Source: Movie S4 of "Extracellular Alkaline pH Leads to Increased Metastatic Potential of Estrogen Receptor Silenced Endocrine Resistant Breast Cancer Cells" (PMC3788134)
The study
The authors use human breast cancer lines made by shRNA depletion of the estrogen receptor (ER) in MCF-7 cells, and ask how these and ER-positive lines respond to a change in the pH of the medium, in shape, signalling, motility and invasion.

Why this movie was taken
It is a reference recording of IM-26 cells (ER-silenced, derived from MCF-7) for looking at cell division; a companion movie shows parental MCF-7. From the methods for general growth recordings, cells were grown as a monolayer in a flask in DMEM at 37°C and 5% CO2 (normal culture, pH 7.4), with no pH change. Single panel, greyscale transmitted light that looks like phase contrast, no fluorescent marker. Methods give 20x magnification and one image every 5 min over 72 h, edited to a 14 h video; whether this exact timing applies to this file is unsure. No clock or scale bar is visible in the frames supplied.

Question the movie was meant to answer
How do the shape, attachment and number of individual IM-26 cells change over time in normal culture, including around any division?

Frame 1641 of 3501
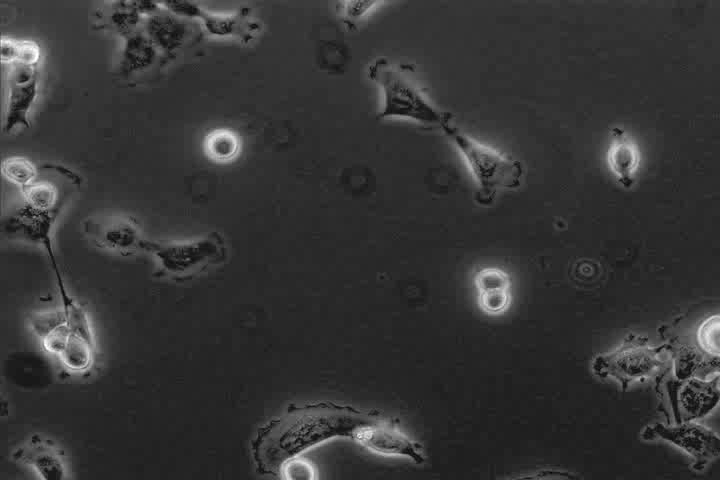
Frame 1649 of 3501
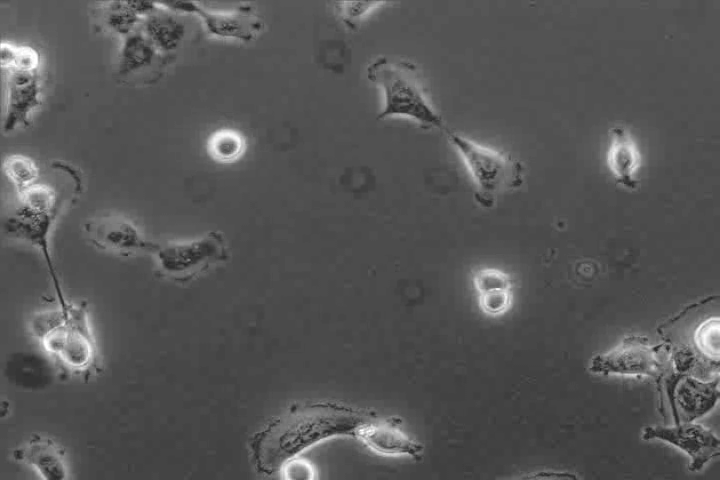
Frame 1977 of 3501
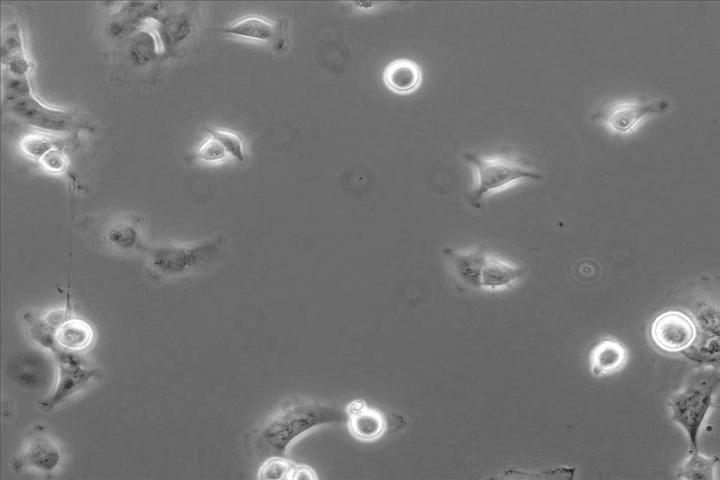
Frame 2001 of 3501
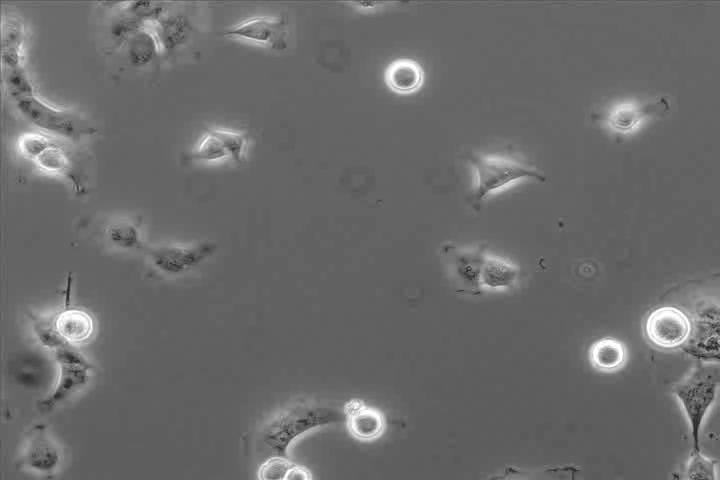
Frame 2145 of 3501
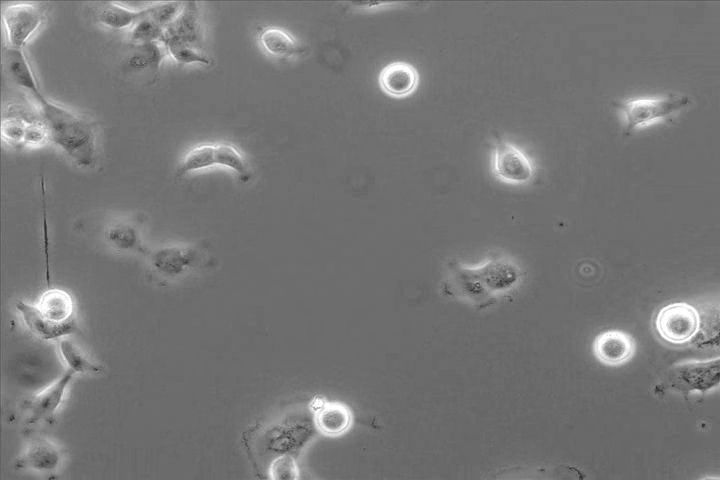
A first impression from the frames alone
A flat cell's body disappears from the top of its tether while its ruffled arc and the tether remain. At 1649 and 1699 this cell has an obvious dark body under the young pair, a ruffled arc beyond the pair, and a long straight tether down to the cluster. By 1798 I can no longer make out the body. The arc and the line are still there, and a smooth sphere sits exactly at the lower end of the line. My notes did not explain this. One inference is that the body was hauled down its own process into the cluster, leaving a lamella without an obvious body. If that sphere is the one that later travels up the same line (about 2161 to 2215), the cell would have made a return trip along one tether. More ordinary readings are that the body lies hidden under the bright pair, that the arc belongs to the flat neighbour on the left (which seems to reach it by 1898), or that the sphere is an older member of the cluster.

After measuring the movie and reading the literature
Vanishing cell body was not hauled down tether
In one event, the body of a flat cancer cell fades from view beside two bright young cells, probably because it slides beneath them; it was not pulled down its tether, because the ball at the tether's lower end was already there.

What could not be tested comes first: without a nuclear or membrane label, nothing in this phase movie shows directly where the flat cell's body went. What can be tested is whether it travelled down its tether, and in this one event it did not.

The disappearance is real. The cell can be followed from about frame 1303, when it moves away from a cluster and leaves a tether behind it. A round cell at its front divides at about 1621-1645, and a bright pair then sits above the body. The exposed dark body shrinks from 268 px at 1645-1663 to 34 at 1741-1759 and about 7 at 1765-1783; a looser threshold agrees. Arc and tether remain.

The lower sphere is not the missing body. A cell is already rounding in the cluster at 1609-1621 and is a clean ball by 1669-1687, with the body still visible above. Through the disappearance its centre moves by a median of 1.4 px per kept frame and never more than 5.7 px. The one large later jump, 19.3 px at 1987, falls in a blocky frame. A space-time plot shows no body-sized passage down the line at 1741-1801, while it catches the later upward passage at about 2170-2210. Thus there was no return trip.

The likeliest fate, about 75%, is that the body drew up beneath the pair and was hidden by its halo. The tether root and lower edge rise to hug the pair, and granules become visible on the right flank. Three results limit this. The pair itself did not move down over the body, so the body must have moved or lost contrast. Texture on the pair's flank did not increase. In the similar S2 cell, a ball hides only part of the flat cell. A slide out of the left edge remains possible: a little material reappears there at 1807-1861, although that edge strip had emptied first. Flattening with loss of contrast is also possible. After about 1873 a neighbour overlaps the arc and its ownership is unclear.

No sampled frames of the three companion movies show a body going down a tether. The passages read use this movie only for mitotic rounding, and Figures 1, 2, 3, 9 and S1 do not show the event. Retraction fibres and nuclei using tumour microtubes as rails are known; neither is demonstrated here. Verdict: probably optical concealment in a single cell, low interest.

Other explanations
1. Body hauled down the tether, sphere = body, return trip (<2%). Against: sphere present and tracked before, through and after the loss; 0 downward passages while the control passage is caught. For: coincidence of place and time.
2. Body slid left out of frame (about 10%). For: the cell reached x=0; thin strands and 8-19 dark px reappear at the left edge at 1807-1861. Against: the left-edge strip empties first (0 px at 1735 with 34 px still to its right), the reverse of an exit to the left.
3. Body stayed but flattened or lost phase contrast (about 10%). For: the gradual fall, and the pair not moving over it. Against: tether root and lower edge visibly move up to the pair.
4. Arc belongs to the left/upper neighbour at 1649-1798 (about 3%). Against: followed with this cell from about 1303; neighbour meets it only at about 1813. For: cannot be separated after about 1873.
5. Splice, focus or compression alone (<2%). Against: gradual over many frames, neighbour on the right stays visible. For: several frames are blocky.

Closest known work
PMC10165398 (opened by keyword), nearest for what is seen: rounding HeLa cells leave retraction fibres. Same: round cells and thin fibres. Differs: fibres to substrate, no travelling or hidden body.
PMC7226329 (opened by keyword), nearest for what was proposed: review saying tumour microtubes are used as guiding rails for nuclei after karyokinesis. Differs: here no nucleus is visible and no body goes down the line.
PMC7614879 and PMC3119661 (not opened; abstract openings only): retraction fibres in mitotic spindle positioning; altered morphology of ER-silenced MCF-7 cells.
Left as new: nothing established.

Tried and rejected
Hauling down the tether: sphere track and kymograph speak against it. Pair moving down over the body: pair rim does not move down. Exit to the left: edge strip empties first, but late edge material keeps it open. Right-flank texture as proof of the hidden body: negative, it did not rise. Straightened kymograph at 1860-2035: unusable. Minutes: not given, as the playback cadence is unknown.

